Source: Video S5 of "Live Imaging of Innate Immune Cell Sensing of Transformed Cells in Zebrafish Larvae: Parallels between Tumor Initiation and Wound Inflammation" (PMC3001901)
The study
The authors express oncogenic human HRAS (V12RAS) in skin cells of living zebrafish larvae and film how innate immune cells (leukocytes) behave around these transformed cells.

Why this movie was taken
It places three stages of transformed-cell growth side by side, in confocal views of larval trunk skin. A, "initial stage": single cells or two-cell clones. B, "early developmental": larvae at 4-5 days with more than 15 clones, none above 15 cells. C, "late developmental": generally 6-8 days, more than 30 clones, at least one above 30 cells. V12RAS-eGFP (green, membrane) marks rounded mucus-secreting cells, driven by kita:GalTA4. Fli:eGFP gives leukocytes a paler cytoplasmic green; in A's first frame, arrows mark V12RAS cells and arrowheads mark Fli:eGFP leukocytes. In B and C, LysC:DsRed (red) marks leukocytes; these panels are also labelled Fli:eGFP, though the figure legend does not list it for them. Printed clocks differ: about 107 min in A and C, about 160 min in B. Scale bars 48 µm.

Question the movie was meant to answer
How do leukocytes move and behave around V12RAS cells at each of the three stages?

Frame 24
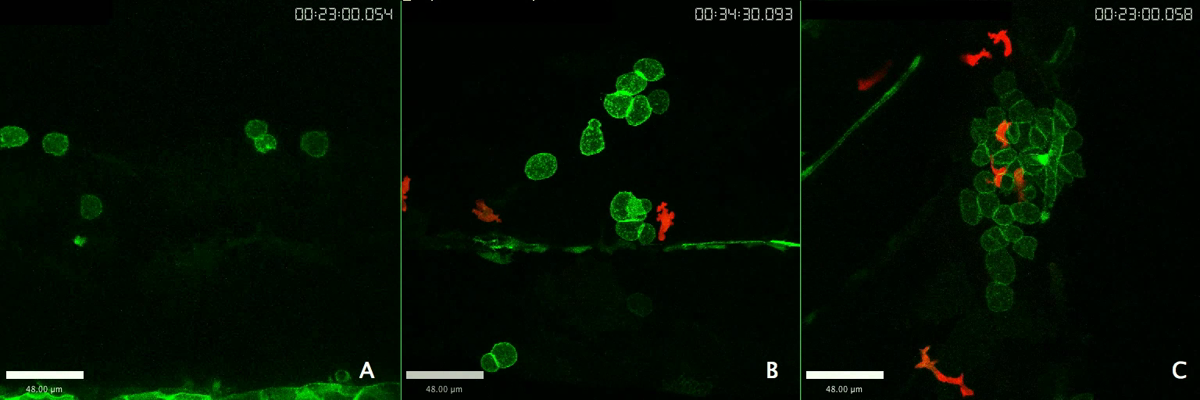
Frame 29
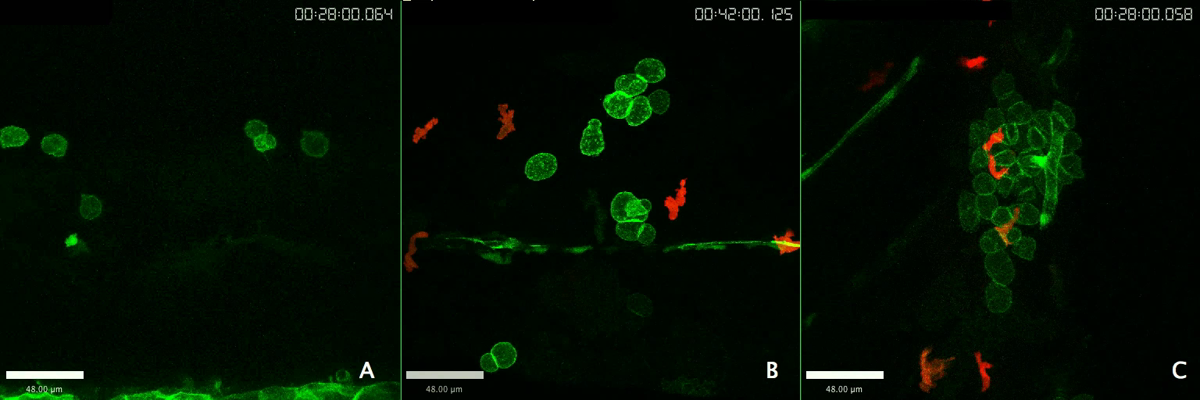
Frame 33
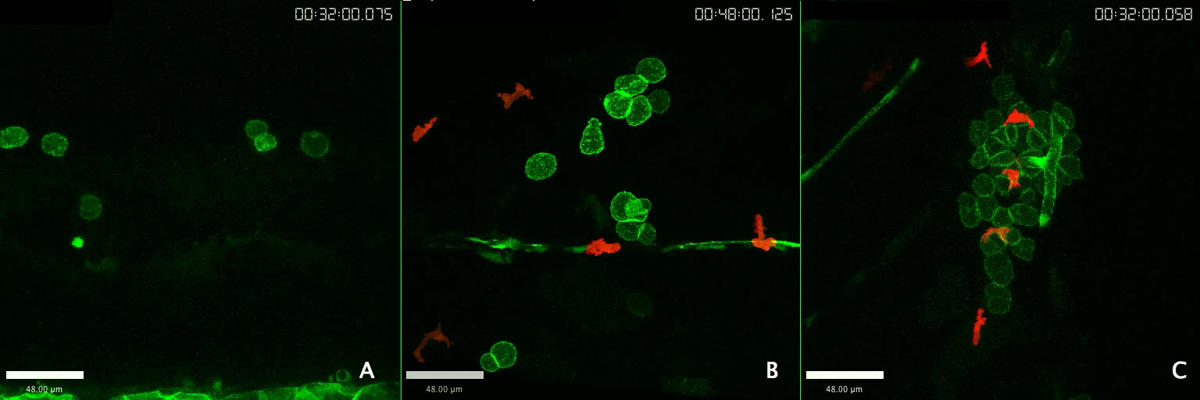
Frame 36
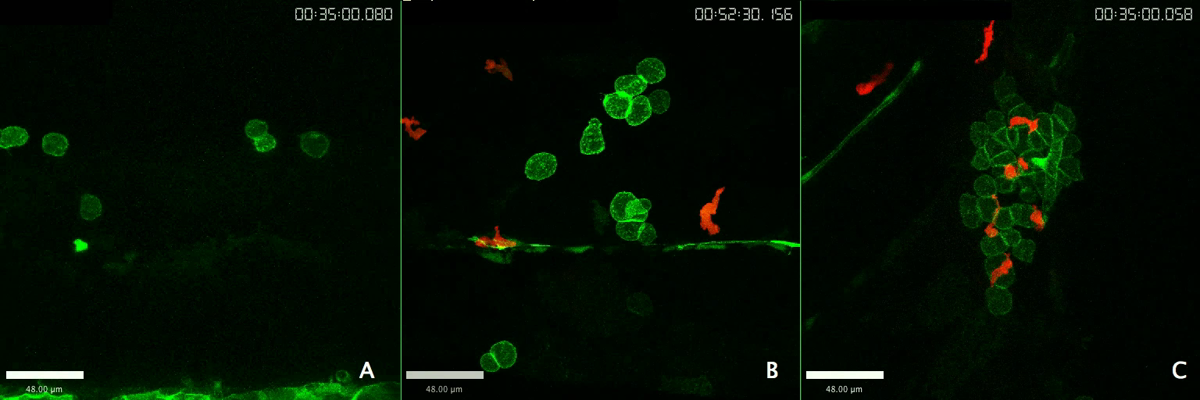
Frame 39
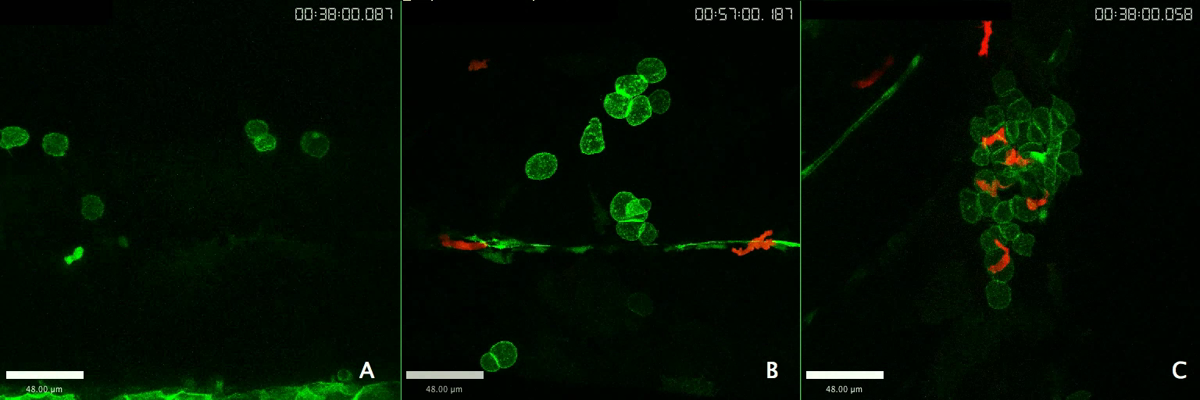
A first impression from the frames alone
A pale DsRed-negative Fli:eGFP cell or process stays beside the clone far longer than the LysC:DsRed visitors. A faint vertical eGFP shape rises near the strand at frame 24-25. It bends and shifts but is still near the clone's side at frames 36-43, spanning roughly 28 min on the printed clock. By frame 43 it stands almost against the clone, and by frame 46 it is no longer clear. The notes treated it as fading near frame 34. LysC:DsRed leukocytes usually left this clone within minutes. This may show two behaviours: transient DsRed-positive cells and a slower, lingering DsRed-negative cell, possibly a macrophage. A vascular process remains possible.

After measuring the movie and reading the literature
Pale, slow immune cell lingers at early clone
In one zebrafish larva, a faint green crawling cell without the red marker, probably a macrophage, stayed about half an hour beside a small clump of cancer-gene-bearing skin cells that red immune cells visited for 3 to 13 minutes at a time, but a second pale cell left within about 6 minutes, so this is one long stay and not a rule.

Two things could not be tested: the cell's type, since no macrophage reporter is in this movie, and whether the clone causes the stay, since no fli:eGFP larva with non-transformed cells was available among the movies opened.

The observation stands. A pale cell is on the left of the lower early-stage clone in every frame 24-45, about half an hour, at three times the surrounding green and with no red beyond the bleed of eGFP-only clone cells. It probably arrived earlier, from the right at about frame 16, passed under the clone, and left the same way by frame 55; identity under the clone is inferred.

With one 3 um rule for both colours, red cells give six runs of 3 to 13.4 min. The pale cell gives 14.9, 29.9 and 4.5 min, broken once when it stands 3-5 um off. A second pale cell stays 6.0 min and walks away. So 1 of 2 pale visits outlasts all six red runs, and 1 of 2 does not. Two behaviours are seen in two individual cases; two classes are not shown. Half an hour also lies inside the spread plotted for early-stage leukocytes.

It is not a vessel sprout. In frames 31-34 and 36-39 the space between it and the strand is nearly dark, and it later leaves to the other side. It is elongated and slow, 0.03 um/s, which fits the authors' Fli+LysC-MPOlow macrophage (0.057) better than their neutrophil (0.168). Speed alone is weak evidence, because a red visitor also slows to about 0.04 at the clone. The pale look matches the macrophages labelled in Videos S7B and S8 and Figure 5A.

Author-labelled macrophages linger at clones in 2 of 4 movies opened; in S9 and S6A a long stay is not clear. The paper already describes slow LysC-negative macrophages drawn to V12RAS cells and contacts often above 2 h. Figure 3B, made from this movie, has no footprint or track at the pale cell's place, so it was evidently not traced; that it is also absent from the retention plot is inferred. The nearest later paper opened reports neutrophil contacts from under one to over 90 min, so long stays are not peculiar to macrophages.

Verdict: a real, untraced example of a known cell type. What is left is one unscored stay, and the question of retention split by lineage, which mpeg and mpx reporters would answer.

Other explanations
1. Vascular or lymphatic sprout. For: the strand is Fli-positive and the cell touches it in 24-28 and 41-45. Against: near-dark gap in 31-34 and 36-39, then it leaves to the other side. About 3%.
2. Several pale cells in turn. Against for the half hour: continuous body at 26-45. For the full 55 min: hidden passages under the clone at 18-23 and 46-50; about 25% that another cell is included. About 3% for the half hour.
3. Small fast Fli+LysC-MPO- leukocyte. Against: fitted length mostly 22-44 um and slow (class 0.248 um/s). About 4%.
4. DsRed-silent neutrophil, or another migrating skin cell with weak kita-driven eGFP. Not excluded without markers. About 5%.
5. Artefact. Against: no duplicated panel B frames, clone and strand still, no red cell beside the clone at 35-45. Under 1%.
6. The strand, which leukocytes patrol, and not the clone, holds the cell. Untested; concerns cause, not identity. About 30%.

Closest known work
Nearest: PMC3001901 (source, passages and figures opened). Same: slow, pale LysC- macrophages beside V12RAS clones, some lingering in S7B and S8. Different: this cell is untracked, and retention is not split by lineage.
PMC4585460 (opened, passages): neutrophil contacts from under 1 min to over 90 min, so long stays are not peculiar to macrophages; L-plastin+LysC- macrophages persist around wounds near pre-neoplastic cells in fixed larvae; no live macrophage dwell in the passages read.
PMC4221567 (opened, passages): mpeg+ macrophages recruited to HRasV12 epidermal cells; counts, no dwell in passages read.
PMC3398414 (opened, passages): neutrophil speed 0.125 um/s near V12RAS cells; no macrophage dwell.
PMC7226149 (review, opened, passages): sustained microglial contact with Akt-transformed brain cells.
PMC8891495, PMC5963855: search results only, not opened.
Left as new: one unscored half-hour stay at an early-stage clone.

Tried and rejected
Class-wide claim of longer macrophage stays: rejected, 1 of 2 visits against it. Automatic nearest-neighbour red speed (median near 0): discarded, unvalidated and probably dominated by static red overlay text. Frame 35 gap values: discarded, box overlapped bright structures. Minimum distance of 1.4 um: a masking floor, not a contact. Static object at (672, 253): strand drift. First draft compared a by-eye pale stay with a rule-based red stay; a check now applies one rule to both.

